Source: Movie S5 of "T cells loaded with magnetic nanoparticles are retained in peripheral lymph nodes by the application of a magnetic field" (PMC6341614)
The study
The authors attach magnetic iron oxide nanoparticles (MNPs) to T cells and test, in culture and in mice, how the particles and an external magnetic field affect the cells' behaviour and location.

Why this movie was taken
It is one of three intravital two-photon conditions (no magnet, one magnet, two magnets); this is the two-magnet condition, with permanent neodymium magnets on both sides of the surgically exposed popliteal lymph node of a living C57BL/6 mouse. A 1:1 mixture of MNP-free (blue) and MNP-loaded (red) mouse primary T cells, labelled with different dyes, was injected intravenously just before recording. High endothelial venules, labelled with MECA79 antibody, are grey. Magenta signal is not explained. Methods give z stacks of 11 to 15 slices, 4 µm apart, every 20 s for 30 min; the printed clock (h:min:s) runs from 0 to about 23 min 40 s. Single panel. Scale bar 20 µm.

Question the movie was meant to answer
How do MNP-loaded and MNP-free T cells move and distribute in the lymph node with two magnets in place, and do the two populations differ?

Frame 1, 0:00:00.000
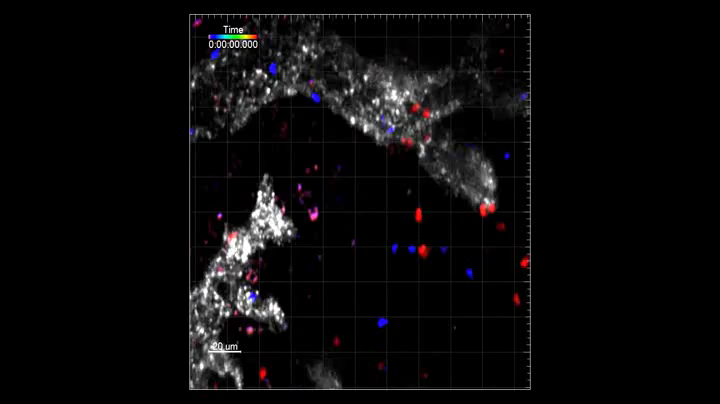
The popliteal lymph node recruits circulating T cells through high endothelial venules (HEVs), whose MECA79-labelled peripheral node addressins outline two branching vessels here. From other work, L-selectin on naive T cells binds these sugars and the cells roll; chemokines such as CCL21 then signal through CCR7 to activate LFA-1, so the cells arrest and crawl out between or through endothelial cells. In the parenchyma they normally crawl by actin-driven amoeboid movement along the stromal network, at roughly 10 µm/min. The experiment asks whether magnets on both sides of the node change how particle-loaded cells migrate, with particle-free cells in the same tissue as an internal control.

Homing is already under way at clock zero. Both populations are present in broadly similar numbers, some overlying or touching the HEVs, including a loaded pair at the tip of one branch, and others apparently tens of micrometres outside them. Cells overlying a vessel could be in its lumen, in its wall or at another depth, if this view is a z projection. Rounded to slightly elongated shapes cannot reveal speed or direction. The unexplained double-signal fragments and crescents near the lower venule are possibly phagocytes containing dye or autofluorescent material. One frame cannot show a magnetic effect.

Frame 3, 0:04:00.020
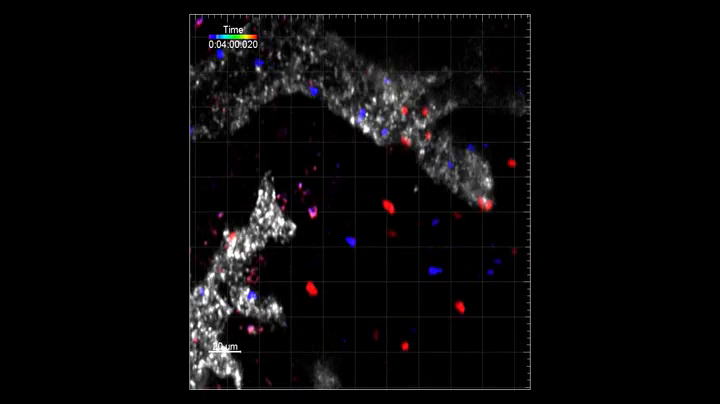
T cells outside the HEVs have crawled to new positions within four minutes, while many at the vessels have barely moved. The loaded pair at the branch tip, other loaded cells at the upper junction and several particle-free cells there remain within a few micrometres of where they were. That is far too slow for rolling, so these cells are probably arrested by integrins, crossing the wall or lingering beside it. Additional particle-free cells now overlie the HEVs, arriving either from blood or from another depth.

Between the vessels, cells of both types shifted roughly 1–3 µm in the first 20 s, compatible with amoeboid crawling at several µm/min. The later rearrangement is too large to match every cell across the gap. Loaded cells show no obvious common sweep, and slow cells at the vessels include both types, so particles or magnets need not explain their retention. The double-signal bodies hardly moved, which favours resident phagocytes or debris over migrating T cells.

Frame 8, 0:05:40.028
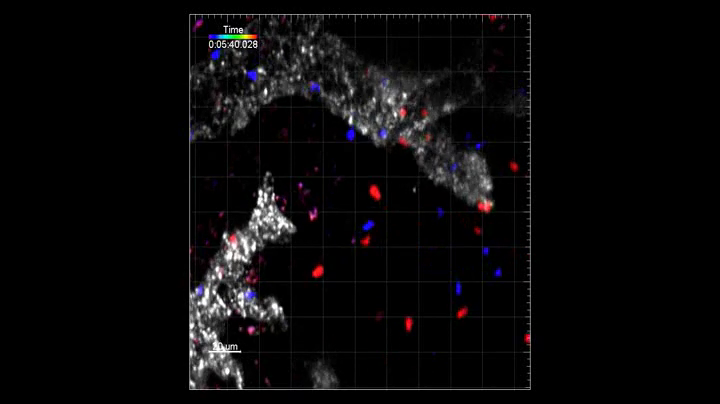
Between the HEVs, both T cell populations are crawling independently, at net speeds of roughly 7–11 µm/min for the faster cells, near the usual amoeboid range in nodes. They elongate, round up and turn: one particle-free cell runs away from the lower venule, then swings sharply and lengthens along its new path, as expected if actin protrusion builds a new leading edge. The brightening of a dim loaded cell probably reflects movement toward the best-imaged depth.

Loaded cells head in several different directions, and one barely advances while changing shape, so a shared magnetic pull is not evident here; stromal guidance and cell-intrinsic turning probably dominate.

At the upper venule, a particle-free cell moves about 14 µm to the vessel's edge and ends just outside its MECA79 outline, a plausible exit, though overlap in depth could mimic this. The loaded cells at the junction and branch tip remain almost stationary, as do several particle-free cells, so prolonged retention is still shared.

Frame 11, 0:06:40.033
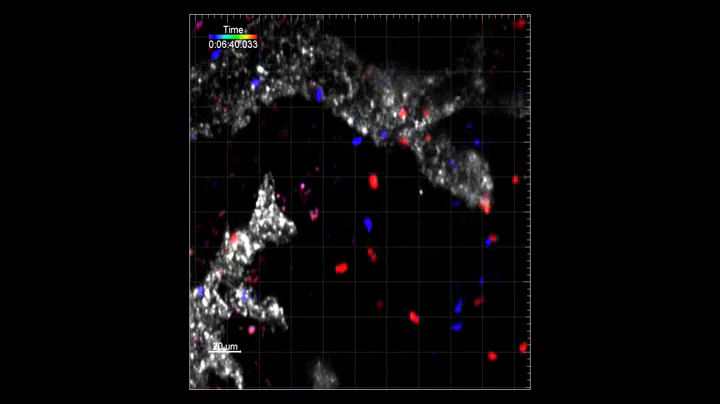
Both T cell populations keep crawling, and the particle load does not stop fast migration. One loaded cell leaves the lower venule's surroundings at about 15 µm/min in near-equal steps, stretching, becoming two-lobed, then compacting, probably as actomyosin contraction brings up its rear. Another loaded cell near the upper margin covers about 18 µm.

Several loaded cells now travel toward the same side of the node, but others crawl across or against that direction and one turns back. With so few cells and the magnet axis unknown, this is not evidence of pulling. A particle-free cell crawls about 10 µm toward the branch tip, dimming as it probably changes depth, while another pivots almost in place.

At the upper venule, three particle-free cells each shift about 5 µm, one elongating at the MECA79 edge. Tissue drift is unlikely because the vessel and loaded junction cells stay put. The loaded pair at the branch tip rearranges end to end, so it is motile despite being retained.

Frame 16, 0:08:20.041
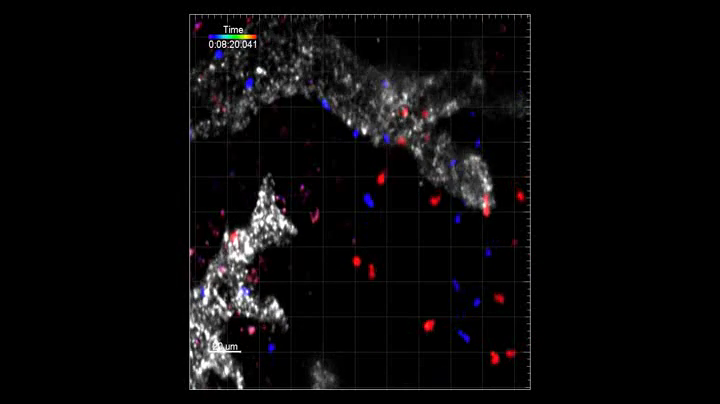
Loaded T cells are crawling more slowly than the clearest nearby particle-free cells over this interval: most tracked between the HEVs advance 5–14 µm, against 14–19 µm for four bright particle-free cells. Two dimmer particle-free cells cover only about 7–10 µm, so the ranges overlap. Loaded cells crawled fast earlier, so this may be ordinary stop-and-go motility rather than particle drag.

Most of these loaded cells drift away from the lower venule, so the bias noted before persists, while three neighbouring particle-free cells cross paths in different directions. Yet one loaded cell goes the opposite way, and another moves, rounds up, then extends sideways and turns about 90°. That looks like a newly formed leading edge, more than passive dragging; a weak magnetic bias remains possible.

At the upper venule's branch, a dim loaded cell appears at the MECA79 edge, brightens and ends several micrometres outside, consistent with exit or a rise from another depth. The loaded junction cells and branch-tip pair stay put, while a particle-free cell slides 7 µm along the vessel margin.

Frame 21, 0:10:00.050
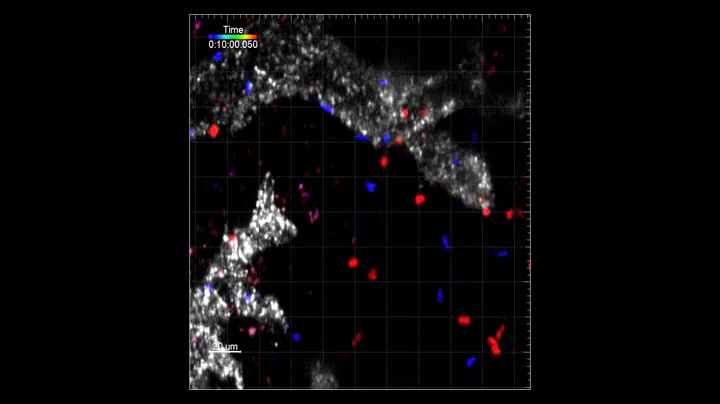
Some loaded T cells now crawl fast while others pause, which is stop-and-go motility and shows that the particles do not prevent rapid migration. Between the HEVs, two loaded cells cover about 21–22 µm (12–13 µm/min), while two others barely advance; clear particle-free cells cover about 8–17 µm. As a group, loaded cells still trail, with a median path speed near 8 µm/min against 10 for particle-free cells, but the ranges overlap widely. The earlier drift away from the lower venule also breaks up: loaded cells move away from it, back toward it, or toward the upper junction. That weakens the case for a shared magnetic pull.

Two neighbouring loaded cells converge and overlap as an elongated body, which a third then approaches. Crossing tracks, brief contact or different depths could explain this; short-range magnetic attraction is possible but untested.

At the upper venule's far margin, a bright loaded cell appears within one 20 s interval, then shifts only about 3 µm. This fits capture from blood followed by arrest, although arrival from another depth is possible. Downstream or upstream cannot be told, but along the same margin two particle-free cells flatten and lengthen, probably crawling along the wall.

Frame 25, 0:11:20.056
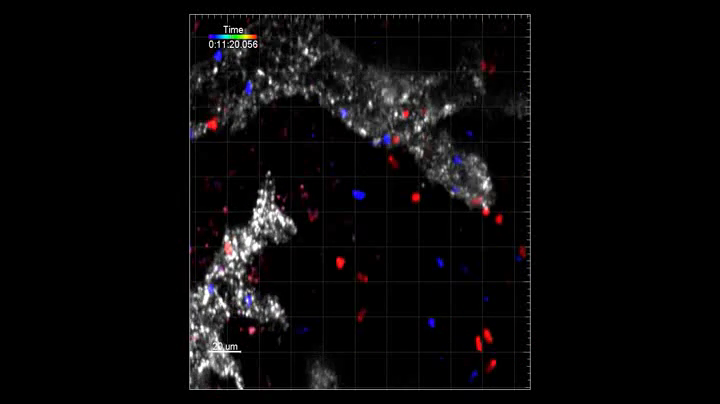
Loaded T cells that had converged near the lower margin begin to separate, which argues against lasting magnetic clumping. The third cell approaches as the overlapping pair stretches into one body; within 40 s three distinct cells are visible, and by the end one lies about 15 µm from its nearest companion, while the other two stay side by side about 8 µm apart. Crossing paths at different depths, or brief contacts, probably explain the encounter better than sustained attraction.

Between the HEVs, two loaded cells advance about 6–8 µm toward the lower venule, while a third crawls about 14 µm on a different course. Two particle-free cells travel nearly parallel for about 13 and 18 µm, showing that a shared heading need not involve particles; common stromal guidance is possible.

Along the upper venule, two flattened particle-free cells crawl toward the junction. One moves about 11 µm and rounds up over the MECA79 signal, so lateral crawling is clearer than exit. The loaded junction cell and one branch-tip cell remain retained, while the latter's partner spreads along the vessel edge.

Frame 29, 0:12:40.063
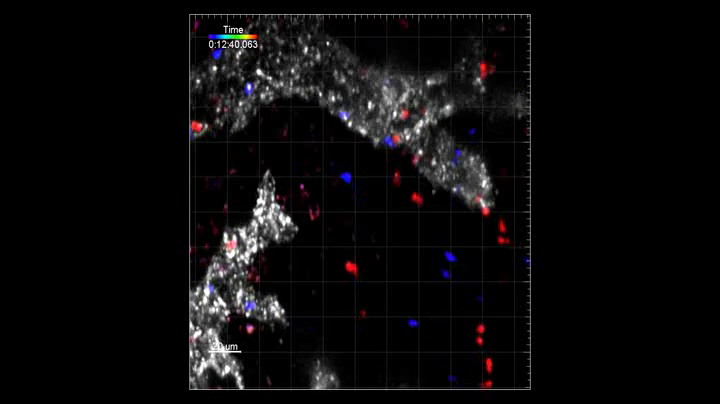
Loaded T cells repeatedly come close together in this interval. Between the HEVs, two about 16 µm apart approach over a minute and end overlapping, while a third crawls about 14 µm from the margin to lie beside another loaded cell near the branch tip. Short-range magnetic attraction is possible, but two particle-free cells also close from about 16 to 11 µm, so shared stromal routes could produce such encounters.

The loaded group that had separated now forms a loose file: two members advance about 12–15 µm in roughly the same direction, leaving a two-lobed body or close pair behind. A common track would explain this, though magnetic chaining cannot be excluded. Three particle-free cells cover similar distances (12–14 µm), so the fastest cells of both kinds are matched.

One loaded cell that had crawled up to the upper junction over several minutes reverses and moves about 11 µm back into the parenchyma, as a cell choosing its own course would and a steady one-way pull would not predict. Nearby, a dim loaded cell appears at the MECA79 edge and creeps about 7 µm along it, perhaps emerging or rising from another depth. Another loaded cell crawls about 10 µm along the opposite end of the upper venule, now clearly motile. The junction cells remain retained.

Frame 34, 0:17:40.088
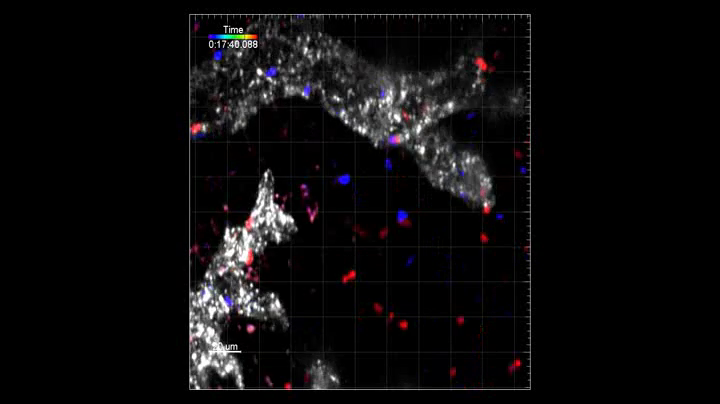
A loaded T cell probably completes its exit from the upper venule, carrying its particles through the wall. Within 80 s the dim cell noted at the MECA79 edge moves about 10 µm into the parenchyma, brightening and elongating, which makes emergence more likely than before; a rise from another depth remains possible.

Two loaded cells ahead of it crawl roughly parallel, away from the venule at about 8–10 µm/min, while a particle-free cell approaches obliquely from the opposite side at about 10 µm/min. One of the two is the cell that had earlier crawled toward this venule and turned back, so the shared heading is not simply a stream of new arrivals. Common stromal routes could explain it; magnetic bias could contribute, but this cell has now travelled both ways, and other loaded cells take different courses or barely advance. The overlapping loaded pair separates again to about 9 µm, further weakening lasting magnetic attraction.

Over the following unrecorded 3 min 40 s, migration rearranges the parenchymal cells beyond individual matching. Two loaded cells now lie on the lower venule's margin, through new capture or crawling. The mixed junction pair and the branch-tip loaded cell apparently remain retained.

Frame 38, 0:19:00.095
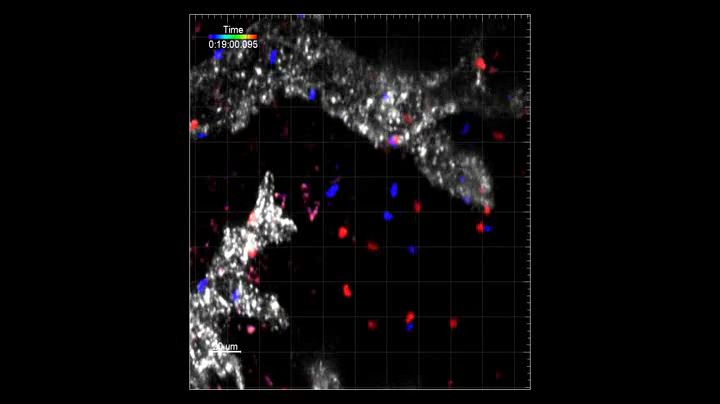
T cells of both kinds keep crawling and meeting one another, and the new encounters need no attraction between particles. Near the branch tip, a particle-free cell travels about 10 µm while a loaded cell moves about 7 µm, ending side by side. An overlapping mixed pair between the HEVs meanwhile splits in nearly opposite directions, to almost 20 µm apart. Shared stromal routes or crossings at different depths explain both.

Speeds overlap: several loaded cells cover about 9–12 µm in 80 s, against 7–17 µm for particle-free cells. The fastest of each kind are matched: a particle-free cell moves about 17 µm steadily away from the upper venule, brightening as it probably enters the best-imaged depth, and a dim loaded cell beyond the upper venule's branch covers about 16 µm. Loaded cells still diverge, and one two-lobed cell swings its long axis round and then compacts, as expected of active turning.

The two loaded cells on the lower venule shift only about 3–5 µm, suggesting arrest or slow crossing. The mixed junction pair and the branch-tip loaded cell remain retained, whereas a particle-free cell moves about 10 µm over the upper venule.

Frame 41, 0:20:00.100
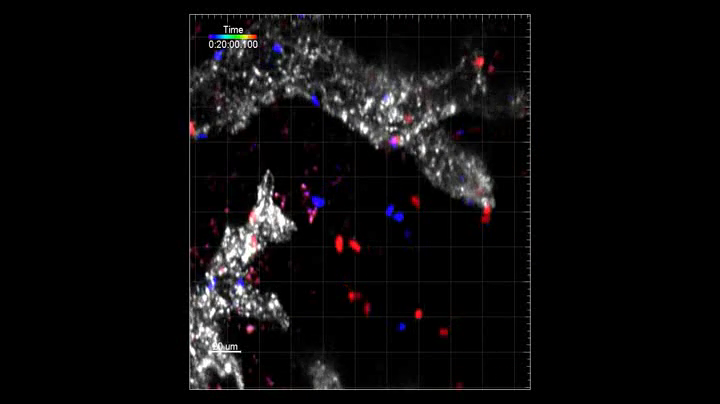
Both T cell types keep crawling and now converge on their own kind, and the particle-free cells supply a useful control. Between the HEVs, two loaded cells close from about 20 to 10 µm and two others from about 26 to 12 µm. Over the same minute, two particle-free cells crawl from about 17 to 7 µm apart, touching on the way, while a third approaches them at about 10 µm/min. Convergence therefore does not require particles; shared stromal paths or chance would suffice, though some magnetic contribution remains possible.

The mixed pair farther out separates to about 13 µm. At the branch tip, the loaded cell leaves its particle-free neighbour, which fades, probably by changing depth, and joins the retained loaded cell end to end.

Another particle-free cell crawls about 11 µm to a double-signal body, possibly contacting a phagocyte. On the lower venule, one loaded cell shifts about 7 µm and dims, so it was not firmly arrested; the other, and the mixed junction pair, stay put.

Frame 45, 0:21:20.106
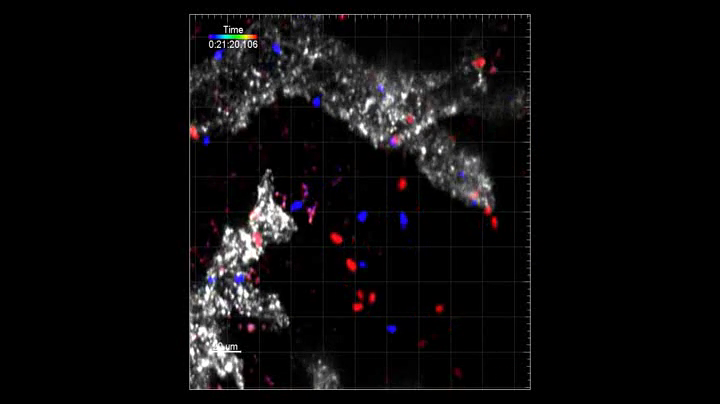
Loaded T cells meet and then part without sticking, the strongest sign so far that particles do not hold them together. Between the HEVs, the closest pair touches after about 40 s, then crosses over and ends about 18 µm apart, each cell having advanced 12–14 µm. Nearby, two particle-free cells also part after contact; one travels about 17 µm, dimming and brightening as it probably changes depth. Three loaded cells still cluster within about 10 µm, so weak attraction is not excluded.

Farther from the venules, two loaded cells crawl about 13–15 µm in nearly opposite directions, which argues against a dominant shared pull. The particle-free cell at the double-signal body moves on about 13 µm toward the lower venule, so any phagocyte contact was brief.

A flattened particle-free cell on the upper venule's margin rounds up and shifts about 4 µm outward, possibly exiting. The branch-tip loaded pair separates slightly, while the mixed junction pair remains retained.

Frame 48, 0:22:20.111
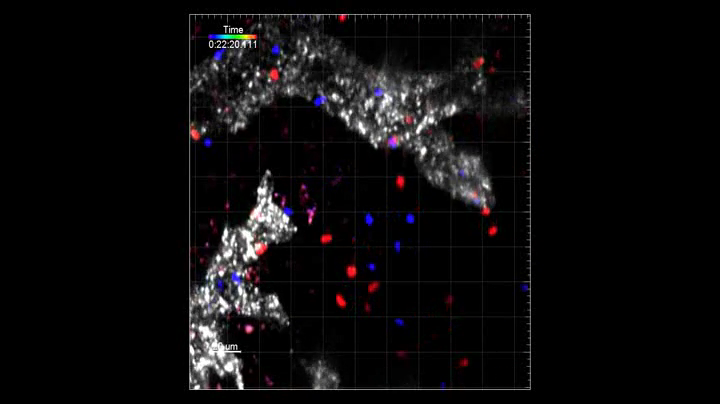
The upper venule is still recruiting loaded T cells late in the recording. A bright one appears over the MECA79 signal within 20 s, then holds position to within about 1 µm for 40 s, as expected of integrin-mediated arrest after capture from blood, though a change of depth is possible. On the lower venule, a retained loaded cell shifts about 7 µm to the edge, brightens and bulges past the outline, probably beginning to exit. At the upper venule's far margin, the particle-free cell that rounded up stays just outside the MECA79 outline, moving less than 2 µm, so its exit remains plausible but unfinished; a different particle-free cell lengthens along the wall.

Between the HEVs, the three clustered loaded cells crawl apart to about 14–22 µm, and the branch-tip pair separates further, again arguing against lasting magnetic attraction. Farther out, loaded cells cover 7–14 µm on diverging courses. A particle-free cell crawls about 6 µm to the lower venule and stops at its margin, so lingering beside vessels needs no particles. The mixed junction pair remains retained.

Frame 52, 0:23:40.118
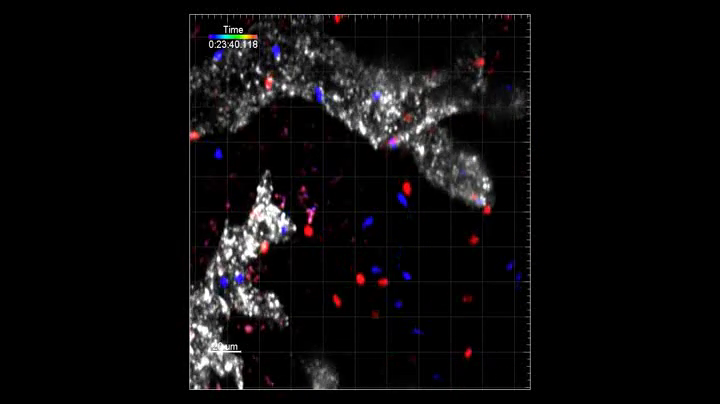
A particle-free T cell probably completes its exit from the upper venule. The cell that had rounded up at the far margin stretches into a two-lobed body, as a cell squeezing through a narrow gap would, then compacts about 10 µm farther out in the parenchyma, leaving a loaded neighbour retained at the wall. Emergence from the sheath around the venule is likely, though depth is unresolved. Elsewhere on this venule, the newly appeared loaded cell holds for most of a minute, then elongates and shifts about 6 µm along the MECA79 signal, probably switching from arrest to crawling on or in the wall. On the lower venule, the bulging loaded cell remains attached, so exit is incomplete. The mixed junction pair stays retained.

Both populations are still crawling independently, with no common sweep of loaded cells. Between the HEVs, one loaded cell advances about 13 µm toward the lower venule and ends beside a double-signal body. The branch-tip cell's loaded companion leaves by about 13 µm, while a loaded cell farther out crawls about 11 µm the opposite way. A particle-free cell is fastest, covering about 19 µm (14–15 µm/min). Another, dimming and then brightening, travels about 13 µm to lie beside a loaded cell.

A subtle magnetic effect would need tracking against the no-magnet and one-magnet conditions.

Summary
The lymph node recruits blood-borne T cells through MECA79-positive HEVs, and those that cross the wall crawl through the parenchyma. From other work, L-selectin, CCR7 and LFA-1 drive rolling, activation and arrest, and stromal networks guide the cells afterwards. At clock zero, both populations already lie at the vessels and outside them. By 6:40, loaded cells are migrating at up to about 15–18 µm/min, stretching, compacting and turning as amoeboid cells do. Around 8:20–12:40 their typical pace dips below that of particle-free cells, then matches it again. From about 9:00 to 21:20, loaded cells repeatedly meet and separate, as particle-free cells also do, and one loaded cell crawls up to the upper junction and turns back (10:00–14:00). A loaded cell probably leaves the upper venule between 12:40 and 14:00, and a particle-free cell between 21:00 and 23:40. New loaded cells appear there around 9:20 and 21:40, probably captured from blood. Meanwhile, cells of both types remain almost stationary at the vessels for many minutes. At 23:40, both populations are intermixed and still crawling.

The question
The movie answers partly. Both populations occupy the HEVs and the parenchyma between them throughout. Moving loaded cells outnumber particle-free ones outside the vessels only modestly, about 8 to 6 on average. In two-dimensional tracks their typical speeds are alike, with medians of about 8 µm/min for both, and the difference is not resolved with 29 loaded and 24 particle-free tracks. The loaded dip at 8:20–12:40 (roughly 6–8 against 8–10 µm/min) is within the overlap. Loaded cells shared a heading around 6:40–8:20 but later diverged or reversed, and their net displacements average close to zero, so no sustained magnetic sweep or clumping is seen. Retention at vessels involves both types.

The companion recordings show a similar pattern: loaded cells have slightly lower median speeds with no magnet (8.5 against 10.6 µm/min) and with one magnet (7.2 against 8.1), neither difference resolved. Two magnets therefore add no visible drag. Each condition is one field with few cells, vessel layouts and cell numbers differ, and the magnet axis is unknown, so a modest effect, or a difference in how many cells the node keeps over hours, cannot be excluded. From other work by a group using such particles, a magnet promotes retention of loaded T cells in nodes (PMC6683429), which a 24-minute view of crawling need not reveal.

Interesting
Some T cells stay at HEVs for most of the recording: a particle-free cell on the upper venule, apparently a loaded cell at the branch tip, and a mixed pair at the junction from about 12:40. Dwelling for around 20 minutes between endothelium and the surrounding reticular-cell sheath is normal in other popliteal-node imaging, although cells there usually crawl at about 5 µm/min (PMC9715433). These nearly immobile cells may occupy endothelial pockets or await an exit site. The retention is fairly certain, the cause uncertain. Luminal and basement-membrane labels with 3D tracking would locate them; LFA-1 blockade would test adhesion.

Particle-free cells flatten and crawl along the upper venule's margin around 10:00–11:20, and another flattened cell later rounds up, stretches and moves off into the parenchyma (21:00–23:40). They may be searching for exit sites, which other work finds to be few and shared (PMC9715433). Confidence is moderate, because luminal and outer-wall crawling look alike. Mapping exits against endothelial junctions, the reticular sheath and CCL21 would test this.

Stationary double-signal bodies near the lower venule receive brief T cell visits (20:00, 23:40). They may be phagocytes containing dye or particles, scanned by T cells. Confidence is low, since autofluorescence and chance contact remain possible. Macrophage and dendritic-cell reporters, unlabelled controls and iron staining would help.

